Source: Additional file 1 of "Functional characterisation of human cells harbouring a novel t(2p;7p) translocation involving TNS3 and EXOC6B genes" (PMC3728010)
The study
The authors culture skin fibroblasts from a patient with a chromosome translocation, t(2;7)(p13;p12), that involves the genes for Tensin3 (a cytoskeleton-linked protein) and ExoC6B (an exocyst protein). They compare these cells with fibroblasts from an age-matched healthy person for gene and protein expression, cell shape and migration.

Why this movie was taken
It is the healthy control half of a scratch-wound assay; a companion movie shows the patient's cells. Cells at about 90% confluence were loaded with CellTracker Blue, a live-cell dye (blue), and a straight scratch was made with a pipette tip of 0.58 mm orifice. Widefield fluorescence, 5x air objective, 37°C and 5% CO2; one image every 1 h for 72 h. Single panel, with no clock, label or scale bar visible in the frames checked. The file has more frames than hourly images, so how frames map to hours is uncertain.

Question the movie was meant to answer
Do control fibroblasts move into the scratch over the recording, when, and how far?

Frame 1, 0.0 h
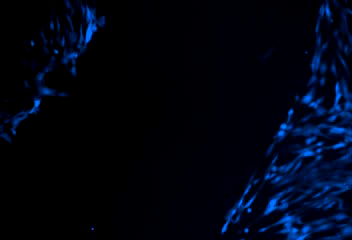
Human skin fibroblasts from a healthy donor form two facing sheets here, separated by the strip the pipette tip has just cleared. Fibroblasts normally crawl as individuals or loose streams. Actin polymerisation pushes a lamellipodium forward, integrin adhesions grip the substrate, and myosin contraction draws the cell body after it. A scratch removes neighbours, and with them contact inhibition, so cells at the margin can polarise into free space. Tensin3 works at the adhesion-actin link and the exocyst delivers membrane to growing edges, which is why the patient's translocation might alter this response. These control cells set the baseline.

CellTracker Blue is trapped in living cytoplasm, so it reports cell bodies well but probably misses thin lamellipodia. It is also diluted by division, and proliferation could help to fill the gap.

The wound is open and almost free of cells. In the sheet on the right, spindle-shaped fibroblasts lie in aligned bundles, and the cells at its lower margin run parallel to the cut rather than pointing into it. The opposite margin is more ragged, with one or two slender cells extending into the gap. A single frame cannot tell early protrusion from cells left displaced by the tip, so migration is not yet shown.

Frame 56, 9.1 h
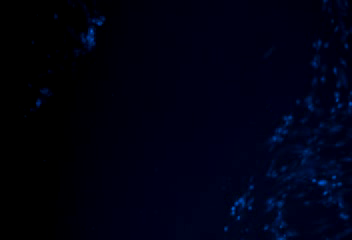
The fibroblasts have barely begun to respond to the wound: neither labelled sheet has advanced, and the gap is still empty after about nine hours. In other dermal fibroblast assays, edge cells are already closing the gap by then (PMC7529912). One right-hand margin cell is an exception: from about 8 h a faint process reaches from it into the gap, and its body starts to shift the same way.

Elsewhere the cells appear to draw in. The spindle cells along the right-hand margin shorten into rounded bodies, and the chain at its lower end gradually breaks into small clusters. The slender cell on the opposite margin is reduced to a compact spot, so its extension was not the start of sustained migration.

CellTracker signal falls most steeply in the first two hours, to about a third, too fast for dilution by division. Bleaching or dye loss is likely, and dimming would hide thin processes first, exaggerating the rounding. However, the beaded clusters keep developing after that drop, so some cells probably are retracting, perhaps through weakened adhesion or stress from scratching, dye or illumination. Unlabelled lamellipodia could still be extending unseen.

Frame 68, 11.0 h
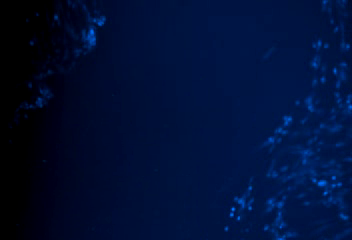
One fibroblast on the right-hand margin has polarised and begun to move, while both sheets otherwise hold their positions. Its faint tapered process reaches further into the gap, and its body follows by a short step, about one per cent of the gap width. This is probably actin-driven protrusion with the body just starting to be drawn after it. The other edge clusters keep nearly the same arrangement. A faint spindle in the gap near the right-hand sheet, possibly a lone weakly labelled cell, also stays put.

The left-hand sheet seems to fill with cells, but they appear in place, without travelling in, as the cell-free gap brightens too. Cells cannot remake CellTracker, so this is a change in illumination, exposure or background. It does not undo the early dye loss: the gap brightens manyfold, yet the labelled cells stand out from it only about a third as strongly as at the start. Some of the apparent rounding and fragmentation was still probably thin cytoplasm falling below detection, as dim elongated cells now visible behind the left margin suggest.

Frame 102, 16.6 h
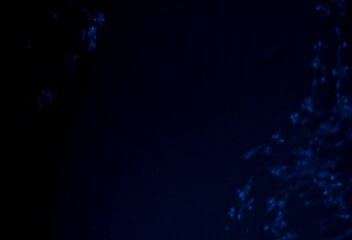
The first fibroblast is now leaving the right-hand sheet for the wound. Where the tapered process pointed into the gap at 11 h, a labelled spindle stands clear by about 13.8 h and then edges forward more slowly. By 16.6 h its body lies clear of its neighbours, aligned with its path. Actin-driven protrusion leads, new adhesions hold, and contraction probably brings the body after it. The advance covers about a tenth of the local gap at most.

It remains a solitary move on that side. The clusters beside it loosen and rearrange, one shifting slightly back toward the sheet. The labelled bodies of the left margin stay put, but from about 14-15 h one cell there sends a faint, slender process toward the gap. The late fading of that sheet accompanies dimming of the whole field, not cell loss.

Deeper in the right-hand sheet, a very bright rounded cell disappears by 14.8 h, while illumination is still strong. It may have respread, divided or detached. The faint spindle in the gap still has not moved, so it may not be a living cell.

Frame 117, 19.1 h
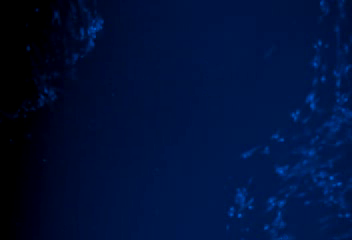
The lone fibroblast leading into the wound has nearly stalled, and the bright cells of the front are not following. Its leading tip gains only about a tenth of its body length, while its tail, long until about 18.3 h, then draws in and leaves a shorter, stouter body. This fits the rear-retraction phase of fibroblast crawling, in which the front adhesions hold while myosin contraction peels off the trailing ones. It could also be a pause, or a thin tail lost against the brighter background.

Just behind it, a cell group shifts slightly back toward the sheet and looks more compact. Contraction, or pull from neighbours still attached to it, may be outweighing protrusion there.

The left-hand fibroblasts reappear in their former places as the whole field brightens, confirming that their fading was not cell loss. Their labelled bodies have not advanced, but a faint process still reaches out from that margin, and a few dim patches lie just in front of it. These may be thin leading cytoplasm or weakly labelled cells. The wound remains essentially as wide as before.

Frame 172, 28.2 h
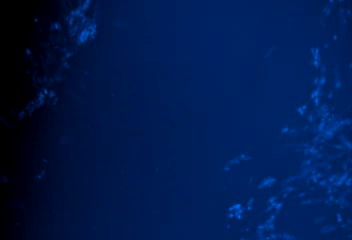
Fibroblasts now enter the wound from both sides. On the left, faint processes lengthen out of the margin from about 20 h, and weakly labelled cell bodies follow; by 27.7 h they lie up to about a tenth of the gap beyond the bright cells. They are probably well-spread or dye-poor fibroblasts. Equally bright fields at 12-15 h show no such cells, so the rise in background alone does not reveal them.

On the right, the lone fibroblast's stall was temporary: it crawls further, and the body behind it moves in step, so the two form a loose chain. The leader probably provides traction while its neighbour follows by cell contact or along deposited matrix. The tip gains under a tenth of the gap in nine hours. After about 24 h, another small group leaves the same sheet.

The bright cells mostly contract. Higher on the right margin, groups drift back toward the sheet, a cluster nearer its lower end packs together, and the bright left-hand cells compact slightly.

Beyond the left-hand sheet, a labelled body settles by about 25 h. If it is the speck seen nearby earlier, it shifted too fast for fibroblast crawling, so a drifting, loosely attached cell is likelier. The wound remains open.

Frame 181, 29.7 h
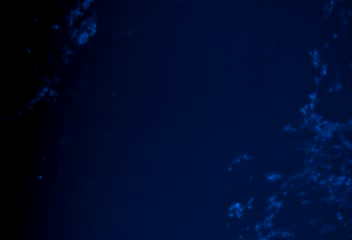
Weakly labelled fibroblasts keep crossing the wound from the left while the bright chain on the right pauses. One faint cell moves about 7% of the gap width in an hour, ahead of the left margin, and another lies below it. Such steady inward travel fits active crawling, so the bright margin understates the true front.

The chain stays outside the right-hand sheet, but its front tip withdraws by roughly a seventh of the chain's length while the body behind it hardly moves. Protrusion and retraction alternate in crawling fibroblasts, so the front is probably losing grip. The small group between the chain and the sheet moves back more clearly and becomes more compact. Contraction or pull from attached neighbours probably outweighs its forward traction. The larger cluster nearest the sheet's lower end holds its place.

Beyond the left-hand sheet, the isolated body rounds into a spot by about 28.5 h, before the field dims, so this is real shape change. It fits weak attachment, although rounding for division is possible. The bright left-hand cells keep their position; their later fading follows the whole-field dimming.

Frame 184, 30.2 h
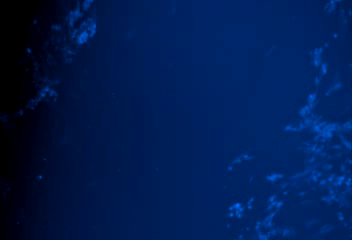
The bright fibroblasts make no measurable progress into the wound here. The leading chain, the small group behind it and the larger cluster near the right-hand sheet's lower end all hold their positions, so the withdrawal seen before 29.7 h has stopped but forward crawling has not resumed. Half an hour is shorter than the stated imaging interval, and this frame is a blend of two hourly images, so the stillness says little about motility. The faint cell nearest mid-gap appears weakly at two places, as expected if it is still crawling inward.

The left-hand sheet again appears to gain cells, but the cell-free gap brightens with it. Dim fibroblasts behind the margin are reappearing in place, and the bright edge has not moved. Its earlier fading was therefore not cell loss.

The isolated body beyond that sheet stays compact despite the brighter field, supporting real rounding rather than a thin process lost from view. It shows no sign yet of respreading or dividing.

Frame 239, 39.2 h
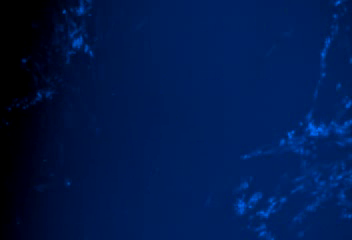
Weakly labelled fibroblasts reach the middle of the wound from the left by about 33-34 h, while the bright cells of the right-hand sheet reorganise into strands. The leading faint cell crosses about half the gap, slows and then seems to turn back, as a cell without neighbours may. By 38.5 h several faint spindles point out from the left margin, with others below it.

On the right, bodies leave the corner of the sheet one behind another from about 33 h and join the isolated chain by about 38 h; cell contact or matrix left by the leaders probably guides them. Meanwhile the chain's tip draws back. Higher up, clumped cells align into a thin, nearly straight strand by 36 h, which suggests actomyosin tension between attached cells.

Lower down, a labelled group comes in along the wound edge from about 33 h, passes the outer face of the lower cluster and settles at its upper end by 39 h, leaving a faint spindle outside. The small group behind the chain also moves toward this cluster.

The rounded body beyond the left sheet moves inward after 37.7 h about as fast as the faint spindles, so crawling is as likely as loose drift. The wound remains open.

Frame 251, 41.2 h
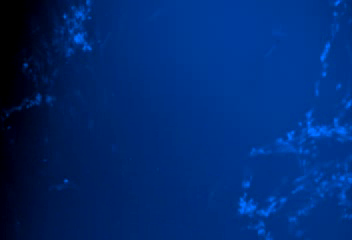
The bright fibroblasts keep contracting into compact, linked groups, while faint ones continue to migrate from the left into the gap. One faint spindle ahead of the left margin advances steadily, about 5% of the gap width per hour, and others follow in the same direction with long processes. This is crawling by weakly labelled cells: the wound only looks empty.

On the right, the chain's leading tip withdraws, faster after 40 h, losing about a seventh of the chain's length. At the sheet's lower end, separate bodies gather into the cluster and a short file of cells aligns toward the chain. Higher up, the taut strand separates into shorter segments, probably because its thinnest links have stretched or let go, although the brighter background could hide fine processes.

On the left, elongated bodies merge into a rounder clump and the lower beads join into a continuous strand by 40.2 h, before the field brightens. Cell-cell adhesion and actomyosin tension probably drive both.

Another faint spindle, beyond the left-hand sheet, moves up to the bright rounded body. In the upper gap near the right sheet, a faint cell also shifts beside the spindle that has never moved, so that fixed spindle is probably not a living cell.

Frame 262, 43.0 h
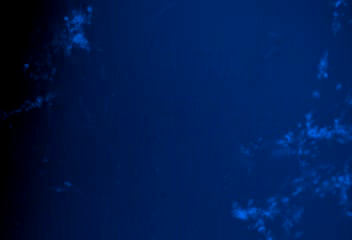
The wound is being entered on both sides, but in different ways. From the left, several faint, elongated fibroblasts now lie ahead of the bright margin, and their leader moves on toward mid-gap. Long processes behind it point the same way, so these cells probably share a direction without forming a tight sheet.

On the right, the lower cluster's front extends from about 41.8 h by a few percent of the gap, and its cells draw out into a band. The chain's tip also reverses its withdrawal and edges outward, but the link behind it thins and the tip separates into faint bodies. The short file joining it to the lower cluster fades too. This starts while the field is still bright, so it is not only lost illumination; traction at the tip probably exceeded the strength of the cell-cell links.

Higher up, one strand segment slides steadily toward the bead below it, and the next piece rounds up. This fits recoil after tension is released, and supports my earlier guess that the strand's links gave way.

Behind the left margin, scattered bright cells regroup into an arc, while the isolated body beyond lengthens slightly, perhaps respreading or merging with the nearby faint spindle. The wound remains open.

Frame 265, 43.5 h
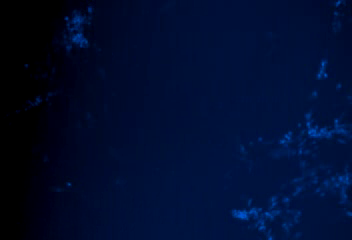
The bright fibroblasts hold their places in this half hour: the lower cluster's front, the separated bodies at the chain's tip and the bright left margin are unchanged. The outward push seen before 43 h has paused, though the interval is too short to call it a stall. The left-hand strand and arc of cells fade where they are as the whole field dims, so they are not being lost.

The fibroblasts at the chain's tip sharpen into separate beads, with a very faint thread behind them. Some contact may therefore survive, and I may have overstated the break. Higher up, the sliding strand segment looks shorter and forked, which could be continued recoil or its thin upper end dropping below detection.

Beyond the left-hand sheet, the isolated body is again a compact spot, which weakens the respreading idea. The faint patches that sharpen in the gap near that sheet despite the dimming are the weakly labelled fibroblasts already on the move: the foremost now lies about halfway across. Part of its apparent jump comes from the end of a blend between two hourly images, but the direction matches its path over the preceding hours.

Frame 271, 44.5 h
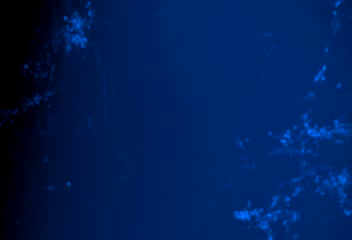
The fibroblasts on the left keep extending into the wound, while cells at the right edge rearrange. A faint cell along the left front stretches into a long, thin spindle, and another process reaches inward from beside the isolated body. The foremost faint cell pauses near mid-gap. Long leading processes are typical of spread, migrating fibroblasts, and probably secure grip before the bodies follow.

On the upper right margin, the strand segment keeps sliding toward the bead below. A small bead reappears in line above it from about 44.0 h as the field brightens, so the segment's upper end was partly hidden before, although the continued slide still fits contraction or recoil.

At the chain's tip, the beads draw apart: the outer pair edges into the gap, while another appears closer to the sheet. This again supports a weakening link, if these are the same cells. The lower cluster's front slips back slightly, so its earlier push has not resumed.

Near the isolated body, which stays fixed and compact, the faint spindle moves steadily away. It is therefore probably a separate crawling fibroblast, which argues against my suggestion that the two merged. The bright left-hand cells regain their arc and strand in place as illumination rises.

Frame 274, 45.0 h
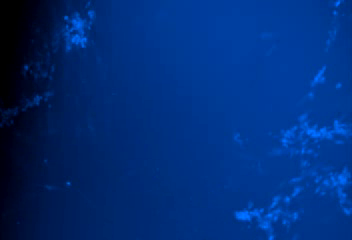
Faint fibroblasts again move within the wound during this half hour, while the bright left-hand cells and the isolated body stay in place. The foremost cell from the left edges on toward the right-hand sheet. From the root of the broken chain, a faint spindle also reaches out into the gap, so weakly labelled cells are probably leaving the right-hand sheet too.

The outer pair at the chain's tip edges a little further into the gap, while the bead left behind nearer the sheet fades almost completely. The link is probably still thinning, although the brighter background could also hide that bead.

Higher up, the sliding strand segment stretches toward the bead below, nearly reaching it. Above, a faint streak extends from the upper strand to the small bead that reappeared at 44.0 h, and the two look continuous. Thin cytoplasm may therefore still connect them, so I probably overstated how far this strand had broken: part of it may be elongating under tension rather than recoiling.

The lower cluster's front holds, without further retreat. The faint spindle beside the isolated body barely moves, so its crawl has slowed.

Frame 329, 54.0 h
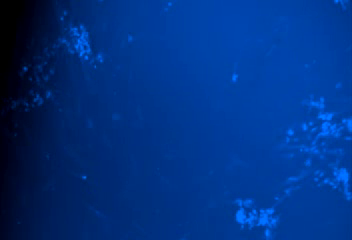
A loose stream of weakly labelled fibroblasts now fills much of the left half of the wound. From about 46 h, faint spindles leave the left-hand sheet in growing number, mostly parallel to one another, and some reach beyond mid-gap; a few others come off the right-hand sheet near the old chain. Fibroblasts crawling as separate but aligned cells would look like this. The spindle beside the isolated body advances with them, whereas the isolated body gains ground only jerkily.

The outer pair left at the chain's tip moves as one compact body parallel to the right margin, over about a third of the gap width by 51 h, then stops. Freed of neighbours, it crawls persistently but not across. Another labelled cell travels through the upper gap.

The bright cells on the right still contract rather than advance. In the lower cluster, cells gather from the linking file toward a front that hardly moves, leaving a thin thread to the sheet. Higher up, the strand's ends draw apart, so my 45 h suggestion of continuity does not hold; its lower segment slides into the cluster below. The upper left clump elongates and sends a few bodies slightly into the gap, while the strand below it fragments.

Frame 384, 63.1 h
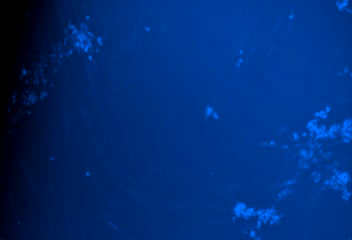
Faint fibroblasts from the left now stretch as an aligned stream well past mid-wound, and by about 61 h its lower part nearly reaches the lower right cluster. The cells lie side by side with gaps between them, so this is closure by many individual migrants. The upper right part of the wound stays largely clear.

A bright group also crosses. It leaves the lower cluster's front by 55.5 h, is clear by 57 h and lies in mid-gap by 60 h, then turns back toward the right side, ending far from its source. It stays one compact, mostly two-lobed body throughout; its apparent separations and rejoining occur only in blends of successive hourly images. It is probably two cells in contact, moving at up to about a tenth of the gap per hour. With no guiding neighbours, polarity is easily reset.

The outermost cell of the upper right sheet advances just under a tenth of the gap, while cells behind it pack into a denser, curved cluster. Traction at the edge and contraction within thus coexist.

The pair resting in the gap draws out into a short file without travelling far. The isolated body moves inward until 57 h, then back. The bright left-hand clump holds its place behind the stream.

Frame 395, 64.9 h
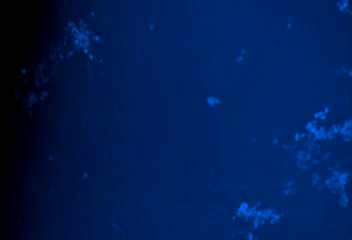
Fibroblasts remain spread across much of the wound, with only small movements this interval. The aligned faint cells ahead of the left sheet keep their arrangement, although their signal weakens with the whole field, so they are dimmed, not lost.

The small bright mid-wound group is still motile, but it travels along the wound instead of across it. Between about 63.4 and 64.3 h it moves roughly its own length toward the upper gap, and its two lobes draw into one compact body. Closer cell-cell contact and rear retraction probably explain this. The old position fades while the new one brightens, so these are blended hourly images, not cells splitting.

On the right, the lower cluster's front slips slightly back toward the sheet and the short file in the gap shortens, which fits contraction outweighing protrusion. The lone cell in the upper gap edges away from the left-hand sheet, whose clump sheds or reveals one small outlying bead. The bright left-hand cells otherwise hold. The wound stays incompletely covered, with its upper right part the clearest.

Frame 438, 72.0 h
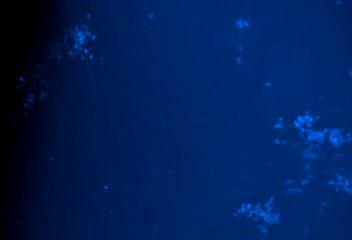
Control fibroblasts end the recording spread through the wound as faint, separate cells, while the bright clumps at its edges never close it. In the last hours fewer faint spindles are visible beside the left sheet, but about as many remain in the far half, some reaching toward the lower right cluster. They have probably dispersed, although low contrast hides some. The upper right part stays sparsely occupied, so closure is incomplete.

The bright mid-wound group stays almost put until about 68.5 h, then runs along the wound for about a third of its width and passes the resting pair. A labelled cell from the upper gap travels the opposite way, so stage drift or bulk flow cannot explain both. Without neighbours, each probably sets its own polarity, though the group's speed could also reflect loose attachment.

In the right-hand sheet, edge cells gather by 68.5 h, then separate into a detached group just under a tenth of the gap out. The curved upper arm packs into a rounder clump behind them, so traction and contraction again coexist. The lower cluster loosens without advancing.

The isolated body near the left moves inward again. Invasion was therefore individual rather than sheet-like, and mostly by cells that hold little label.

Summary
In a scratch assay, fibroblasts freed from neighbours polarise into open space: actin drives protrusion, integrin adhesions hold, and myosin pulls up the rear. Here two populations behaved differently. At 0 h, spindle-shaped cells formed aligned sheets on both sides of a nearly empty wound. The brightly labelled cells became compact and beaded within hours and hardly advanced as sheets. One left the right-hand sheet, starting at about 8-11 h and clear by 13.8-16.6 h; it led a loose chain by 28 h, which broke up by 43-45 h. Weakly labelled spindles, in contrast, left the left-hand sheet from about 20 h, reached mid-gap by 33-34 h, filled much of the left half by 54 h and stretched nearly to the lower right cluster by about 61 h. A bright group also crossed to mid-gap by 60 h. By 72 h the bright cells formed clumps, while faint cells were scattered through the wound, with its upper right part still sparse. Contraction and cell-cell adhesion probably held the bright cells back.

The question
Mostly answered. Control fibroblasts do move into the scratch: a single cell from the right at about 8-16 h, then many weakly labelled cells from the left after about 20 h (visible at 28.2, 41.2 and 54.0 h). They reach halfway by 33-34 h and nearly the far side, along the lower wound, by about 61 h, but cover is incomplete at 72 h. They move as individuals, so the bright margins badly understate the advance. In the companion patient movie, faint spindles fill almost the whole field by about 36-42 h, so those cells close sooner, although the wounds differ in shape and one field of each cannot establish a difference. Dermal fibroblasts in another assay closed half the wound in 16 h (PMC7529912). Times are approximate, and without a scale bar distances are fractions of the gap.

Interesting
1. The cells that cross are faint, and the bright ones clump (41.2, 54.0, 72.0 h). Heavy dye or light dose may impair adhesion, rounded cells may simply look brighter than spread ones, or dividing migrants may dilute the dye. I am confident that faint cells migrate, because equally bright early fields lack them and single cells can be followed from hour to hour, but unsure why they are faint. Phase contrast with a viability dye and unlabelled controls would tell.

2. Bright strands tighten and break (39.2, 43.0, 45.0 h). This could reflect contractile dewetting, weakened adhesion or stress. I am fairly sure of the reorganisation, not its cause. Low-dose blebbistatin should relax the strands if myosin tension drives it.

3. Detached bright groups travel fast, turn and move along the wound (54.0, 63.1, 72.0 h). They may crawl without neighbours to set polarity, or be loosely attached clumps carried by unlabelled cells. I am confident of the displacement and only moderately sure it is crawling. Frequent imaging with labelled nuclei and an actin reporter would test this.

